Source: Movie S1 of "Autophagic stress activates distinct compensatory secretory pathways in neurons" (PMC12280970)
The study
The authors culture cortical neurons from wild-type mouse embryos and from mice carrying the Parkinson's disease-associated LRRK2 G2019S mutation, which makes the LRRK2 kinase hyperactive and impairs autophagosome maturation. They ask what these neurons release into their surroundings.

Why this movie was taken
It is the control example for live imaging of LC3 near the cell surface; a companion movie shows a LRRK2 G2019S neuron. One live control neuron was transfected with LC3 tagged with the red fluorescent protein mScarlet, shown in greyscale. LC3 is a protein associated with autophagosome membranes. Imaging is by TIRF, which lights mainly the thin layer next to the coverslip, including the cell surface there. Single panel. Magenta circles, where they appear, are the authors' marks on example spots they picked out. Captured at 2 frames per second. The caption says three minutes, but the printed clock runs from 00:01 to 04:59 (min:s); the clock is used here. Scale bar 5 µm.

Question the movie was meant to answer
How do LC3 spots near the surface of a control neuron behave over time, and do any look like fusion with the plasma membrane?

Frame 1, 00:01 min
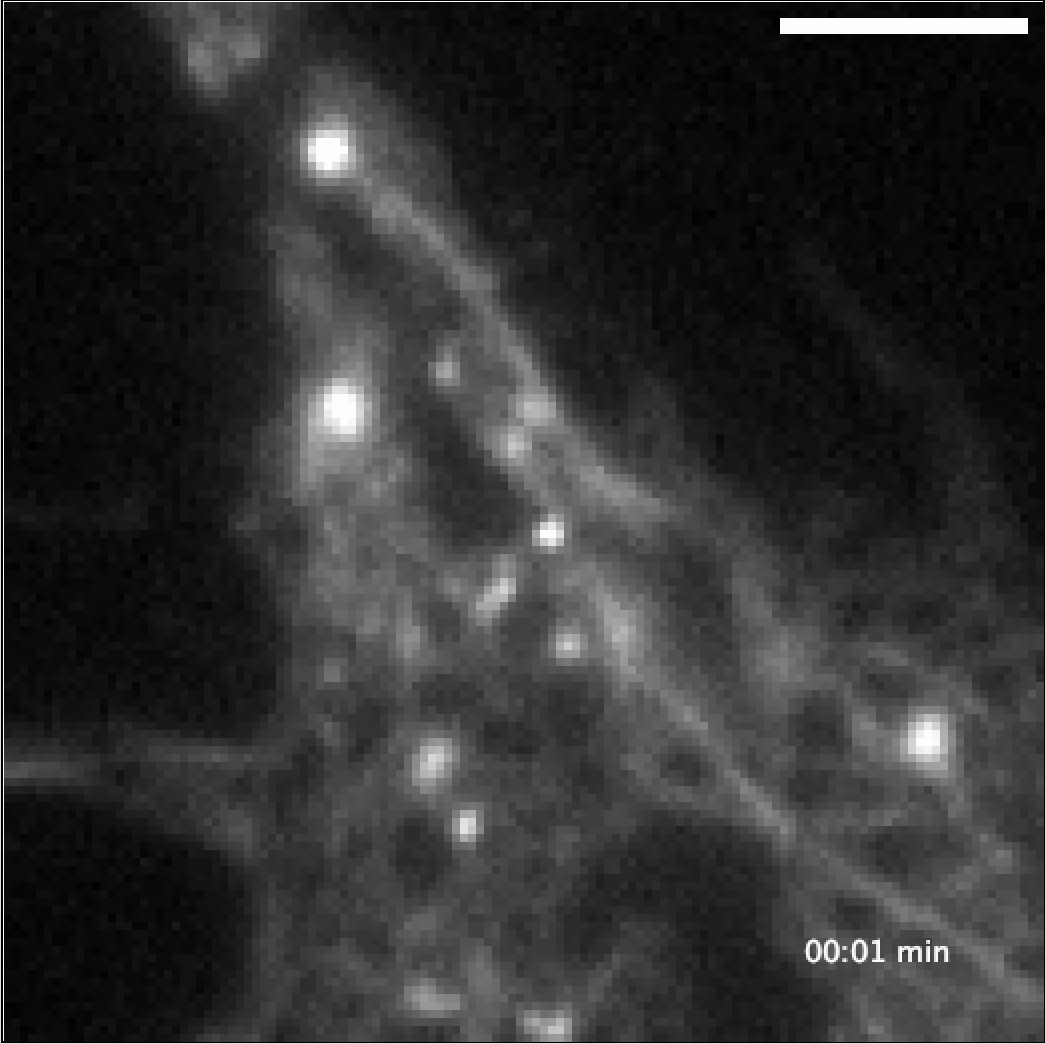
This neuron recycles its own cytoplasm by autophagy, and mScarlet-LC3 reports part of that pathway. LC3 exists as a soluble cytosolic pool and as a lipid-anchored form on autophagosome membranes. In neurons generally, motors carry autophagosomes along microtubules while they mature by fusing with endosomes and lysosomes, which degrade the cargo. Work in other cells suggests that some LC3-positive compartments instead fuse with the plasma membrane and release their contents. This control shows how often such behaviour appears when LRRK2 is not hyperactive.

At the start, the neuron already holds about a dozen LC3 spots near its adherent surface, scattered through the broad cell region and along its tapering edge. They range from about half a micron to a micron across and vary in brightness, so they probably include autophagosomes at different stages, though the brightest could be clustered organelles or LC3 aggregates. Fainter LC3 fills the cytoplasm between them, consistent with the soluble pool; darker patches are probably organelles that exclude it or places where the cell lifts away from the coverslip.

One frame cannot show whether any spot is docked, moving or fusing. Fusion might appear as a flash that spreads or abruptly vanishes, but a spot moving deeper would also dim in TIRF.

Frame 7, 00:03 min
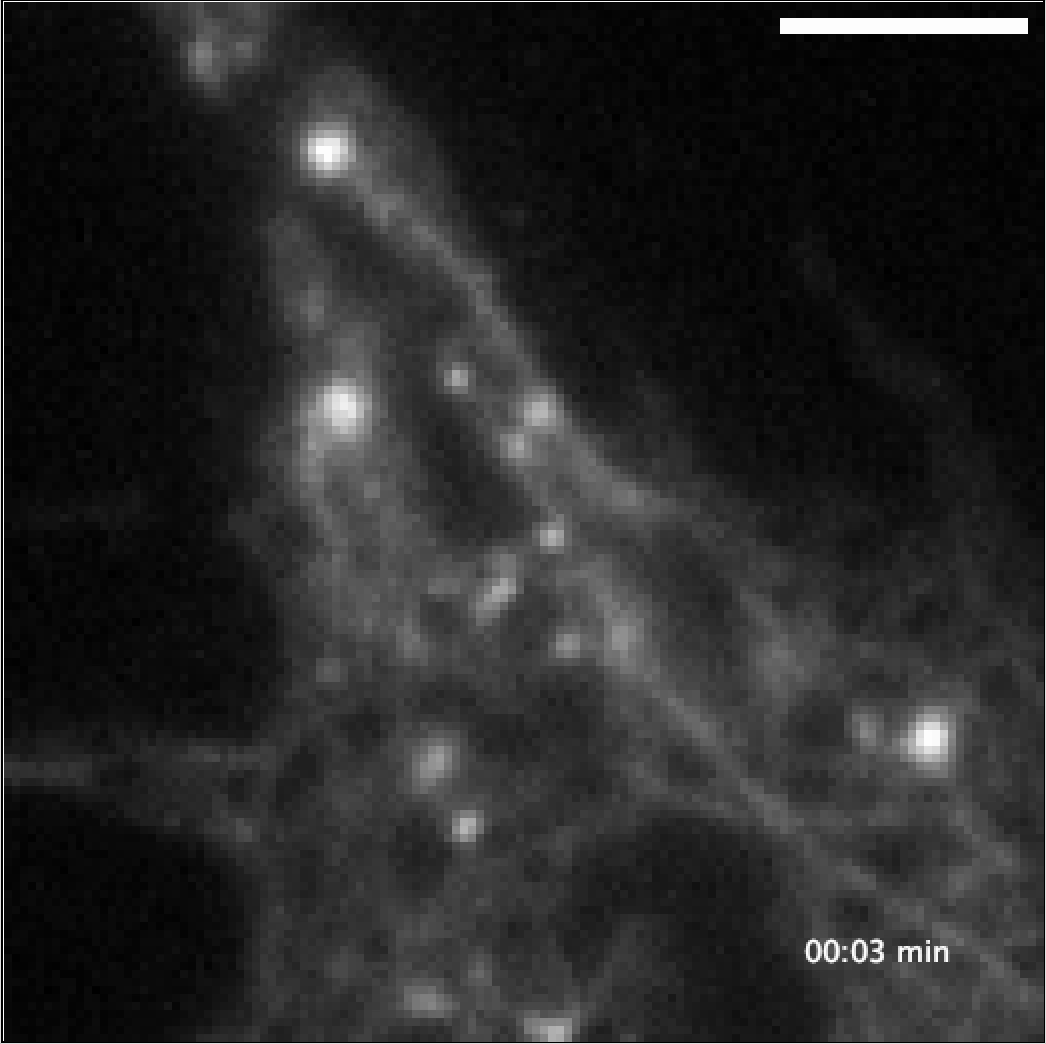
Most of the neuron's LC3 compartments hold their positions over these two seconds, so they are probably tethered, docked or caught between motor runs. The smaller spot beside the dark, LC3-poor patch is an exception, creeping about a quarter of a micron. That is slower than the sustained microtubule runs known for neuronal autophagosomes, and fits short-range jostling or a drifting tether.

A faint LC3 spot also becomes distinct about 1.3 µm from the large compartment on the far flank. Its signal builds over successive frames at nearly the same place, so an existing organelle has probably settled toward the membrane; two seconds is too short to build a new autophagosome.

The whole field, cytosolic LC3 included, loses about a fifth of its signal. That is probably a shared change in focus or excitation, because bleaching this fast would soon darken the cell. The compact spot at the end of the dark patch loses more than its share, so it has probably also moved slightly deeper, but it neither flashes nor spreads and remains visible. Nothing yet resembles fusion.

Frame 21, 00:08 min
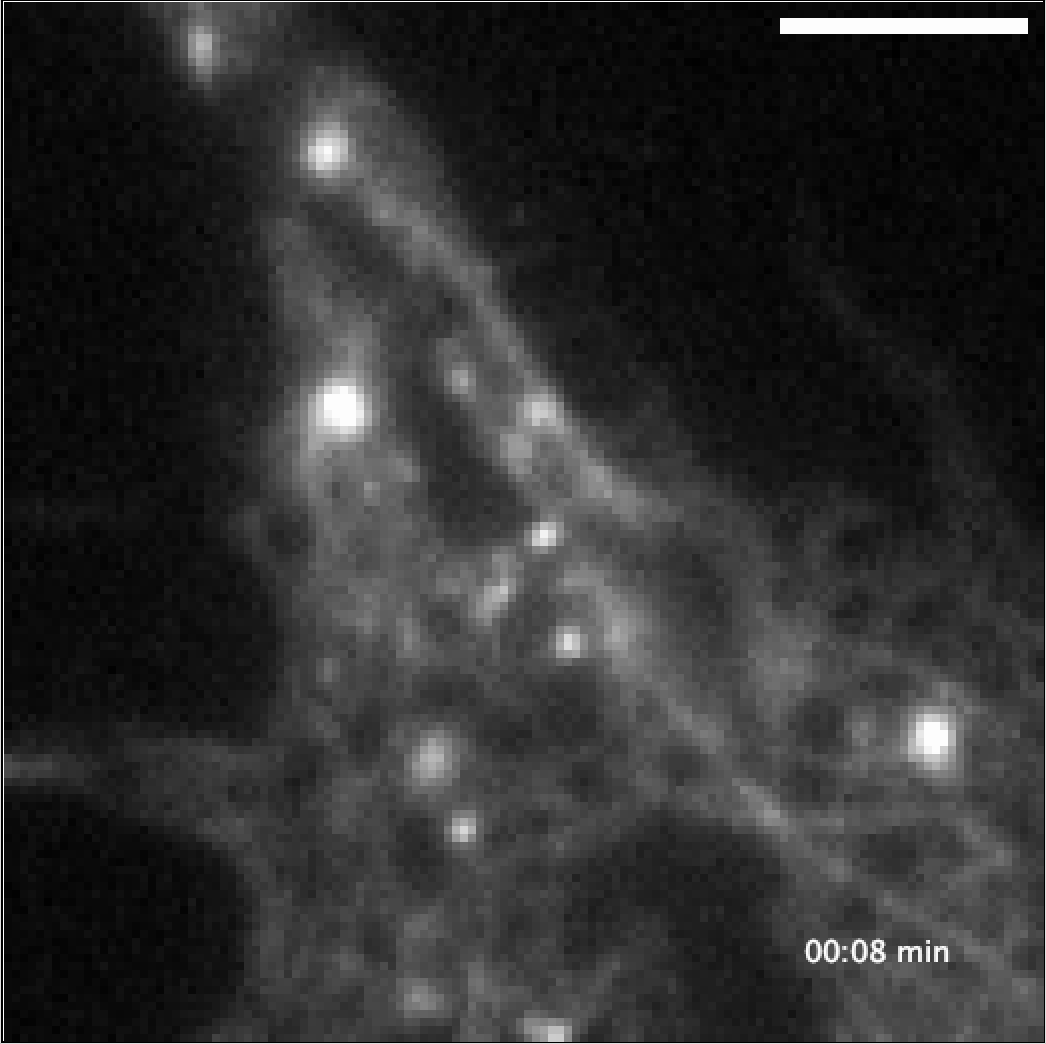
Individual LC3 compartments are moving toward and away from the plasma membrane by small amounts, with little travel along it. A spot just below the dark, LC3-poor patch brightens and sharpens within about a second and a half, then stays bright in place for the remaining three seconds. The compact spot at the patch's end also brightens while shifting about 0.2 µm. Steady brightening without spreading or loss fits an organelle settling closer to the membrane, perhaps onto a tether, better than fusion; rotation or LC3 recruitment could contribute.

The whole field regains most of the signal it had lost, so that earlier dimming was not bleaching. The spot at the patch's end and the one just below it gain more than the field does, so their own brightening probably includes real movement in depth.

Other compartments do the opposite: the faint spot beside the large far-flank compartment fades after its brief appearance, and two spots along the patch's upper flank dim and blur. They fade gradually, without a preceding flash, so withdrawal or defocus is likelier than release. The largest compartments stay put, probably more firmly held.

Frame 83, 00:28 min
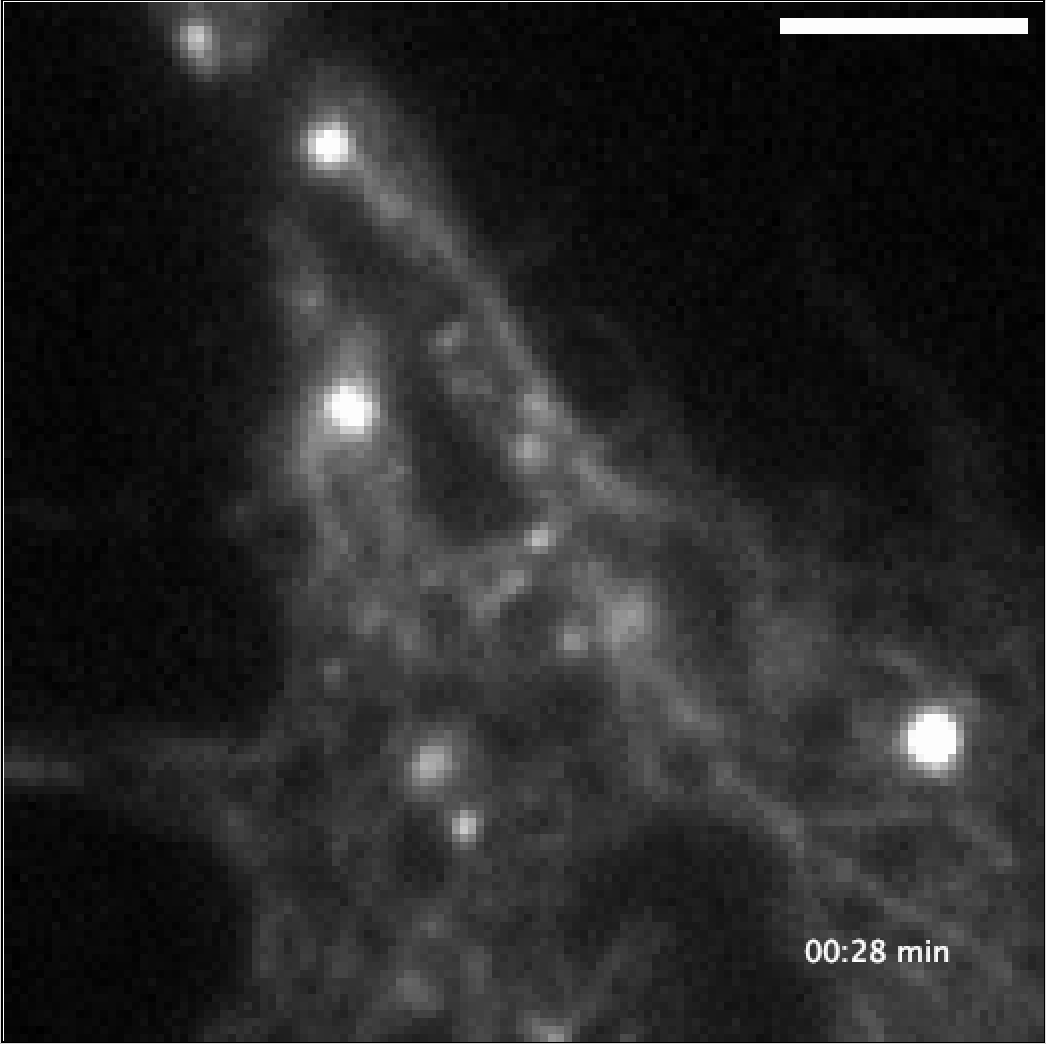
The neuron keeps its largest LC3 compartments near the surface while smaller ones come and go over about ten seconds. The spot just below the dark, LC3-poor patch stays bright until about 16 s, then loses about a third of its signal in under a second, wavers, partly recovers by 25 s and sinks again by 28 s, remaining in place and still faintly visible. The abrupt drop is somewhat fusion-like, but it is partial, no flash or spreading halo accompanies it, and the later rebound fits an organelle shifting in depth better than one that has emptied. A brief partial release cannot be excluded.

Beside it, diffuse LC3 gathers into a patch about a micron wide. This is probably organelles clustering or settling lower, rather than LC3 released by the fading spot, because the two stay separate.

The large compartments at the cell's tapering end and far flank brighten even as cytosolic LC3 fades slightly. Bleaching cannot cause that; they have probably moved closer to the membrane or gained LC3. Their near-fixed positions support firm anchoring.

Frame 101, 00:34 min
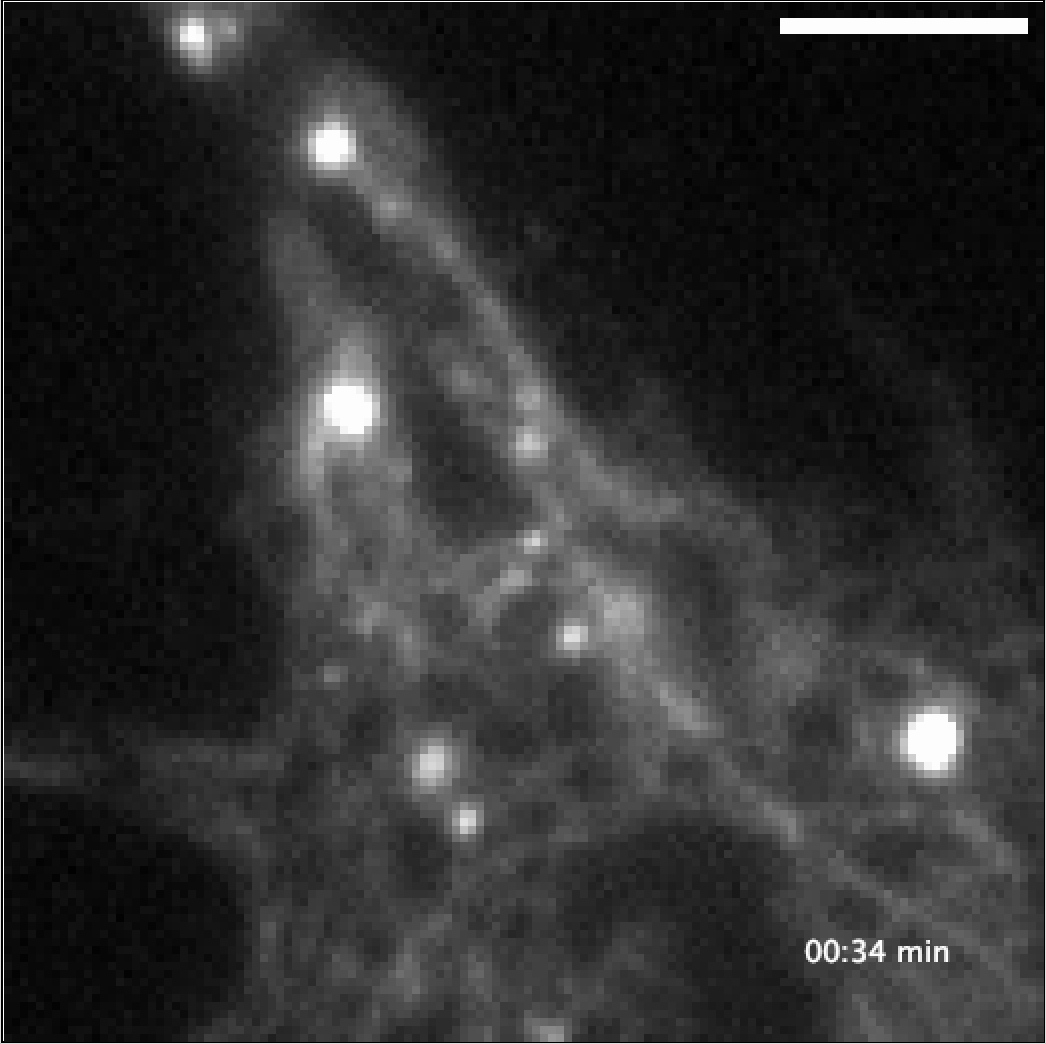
The LC3 compartment just below the dark, LC3-poor patch has returned to the membrane, so its earlier dimming was not full release. It brightens and sharpens at essentially the same place, mostly between about 30 and 32 s, then stays bright. Bleaching cannot explain that recovery, and a fresh organelle landing on exactly this spot is less likely. The compartment probably sways in depth on an attachment that has held so far.

Two fainter LC3 spots, one on the patch's upper flank and one near the opposite cell edge, fade into the cytoplasm over a few seconds. Neither flashes or leaves a spreading halo, so retreat from the surface remains likelier than fusion.

The diffuse LC3 gathering becomes less compact as signal strengthens along the adjoining strand, perhaps because organelles or cytoplasm shift along it. The largest compartments remain anchored.

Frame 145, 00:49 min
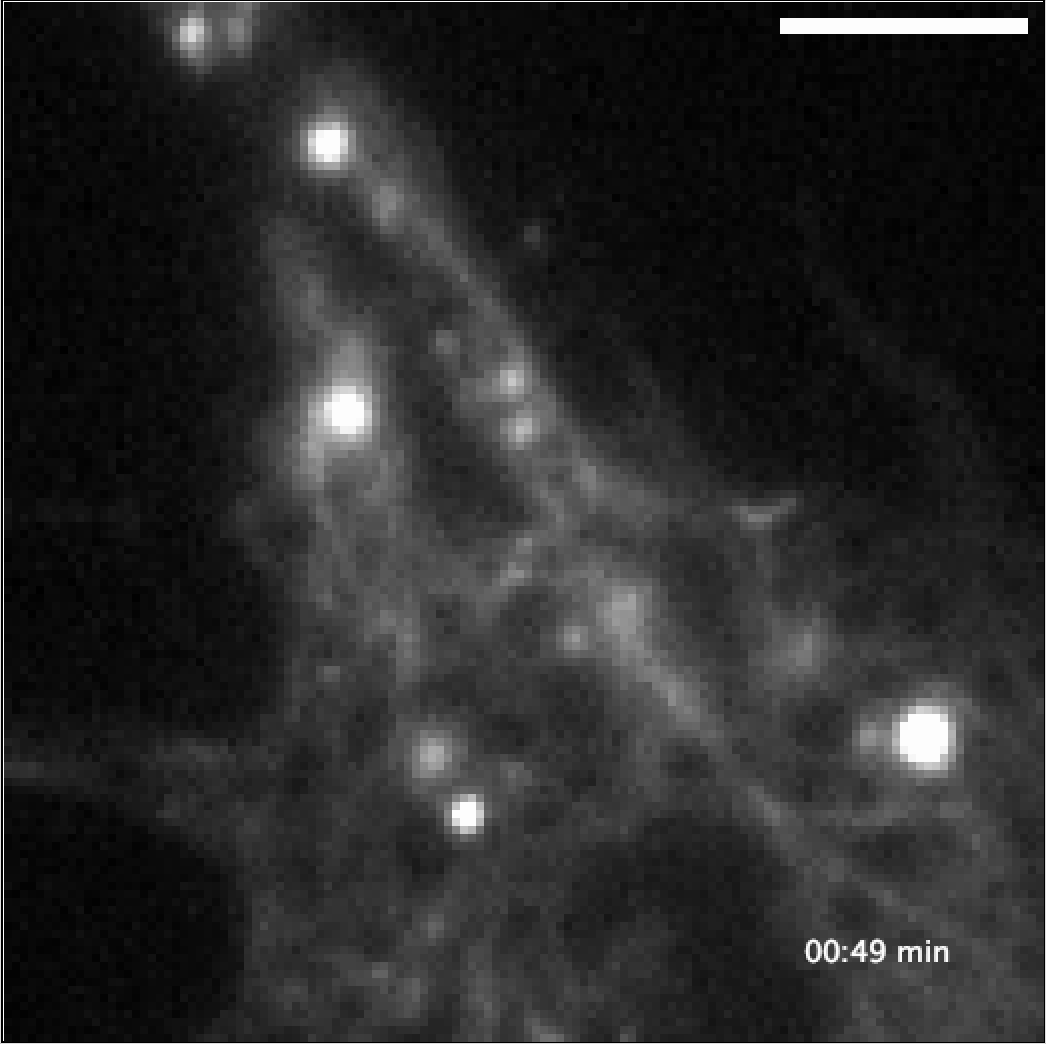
The neuron's smaller LC3 compartments keep exchanging places in the thin layer beside the membrane, apparently independently of one another. In the neighbouring pair in the broad region, one dims until about 44 s and then partly recovers, while its partner, just over a micron away, brightens strongly by 46 s. Bleaching or a focus shift would affect both alike, so each probably moves in depth on its own or changes its LC3 load. The small companion beside the large far-flank compartment returns by 37 s, at the site where a faint spot appeared in the first seconds, and stays; one organelle revisiting the surface is likelier than two arriving at the same place.

The spot at the dark patch's end flickers and is lost by about 44 s. The one just below it dims between 46 and 49 s, as it did before. Neither shows a flash or spreading halo, so retreat remains likelier than fusion.

At the cell edge, a micron-long LC3-positive strand appears around 42 s, brightens and bends. It is possibly a small protrusion or membrane fold filled with cytosolic LC3, though a tubular organelle is possible.

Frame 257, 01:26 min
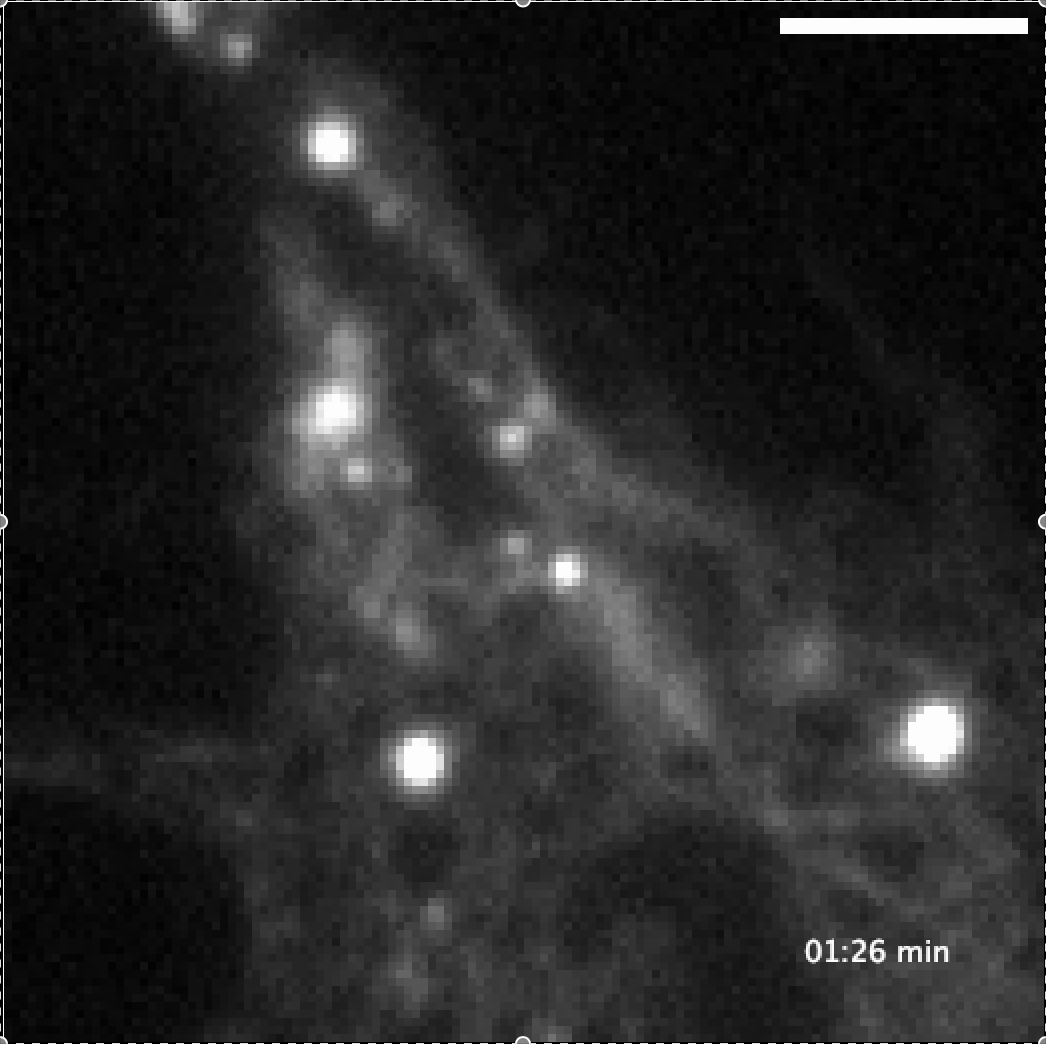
The neuron moves small LC3 compartments sideways by up to about a micron and then parks or loses them. In the broad region, the bright member of the pair creeps toward its neighbour from 49 s, comes within about a micron, and then loses nearly all its signal in about three seconds, between 0:54 and 0:57. This is the sharpest loss so far, so it is more fusion-like than the slow fades. Yet no halo spreads and the organelle is still moving as it dims, so retreat, or capture by its neighbour, fits at least as well. The neighbour then brightens from about 1:01 to 1:14 and stays bright, as expected of settling at the membrane; merging of the two is possible but not seen. A smaller spot just under a micron from the loss flares from about 1:00 to 1:07 and goes.

The spot below the dark patch runs about 1.1 µm toward the patch between 0:54 and 0:58, doubling in brightness as it goes, then holds its new position. At roughly 0.3 µm/s this fits a short motor run ending in docking, so my lasting attachment cannot be a fixed anchor.

A small compartment emerges beside the large one on the patch's flank by 1:08 and persists, through fission or simple arrival. The strand at the cell edge vanishes by about 1:01, which favours a transient protrusion or fold.

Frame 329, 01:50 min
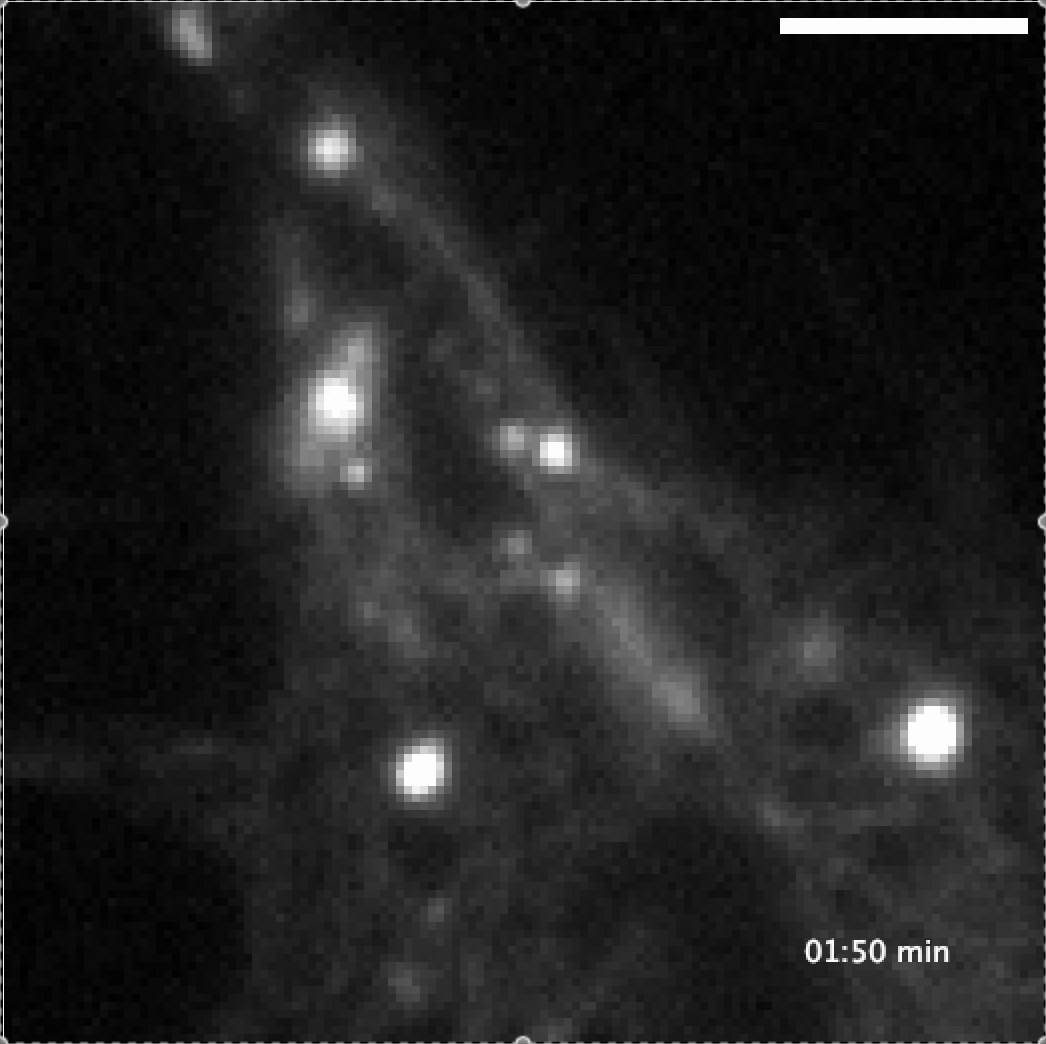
The neuron brings another LC3 compartment to the membrane on the upper flank of the LC3-poor patch. A diffuse LC3 signal there sharpens into a distinct spot by 1:42, shifts about a micron overall, and is the brighter of a close pair by 1:50. That is too quick for building an autophagosome, which usually takes minutes, so an existing organelle has probably risen from deeper. Its neighbour peaks around 1:39 and then dims, so a shared focus change cannot explain both.

The compartment just below the patch loses much of its signal between 1:30 and 1:34, yet persists at nearly the same place, which argues against complete release by fusion.

The large compartment in the broad region dims and elongates from about 1:39, then brightens and rounds up again. It may be two attached organelles or a non-spherical one tilting, which keeps the earlier merger possible but unproven. The far-flank compartment remains anchored. No spreading halo accompanies any loss here.

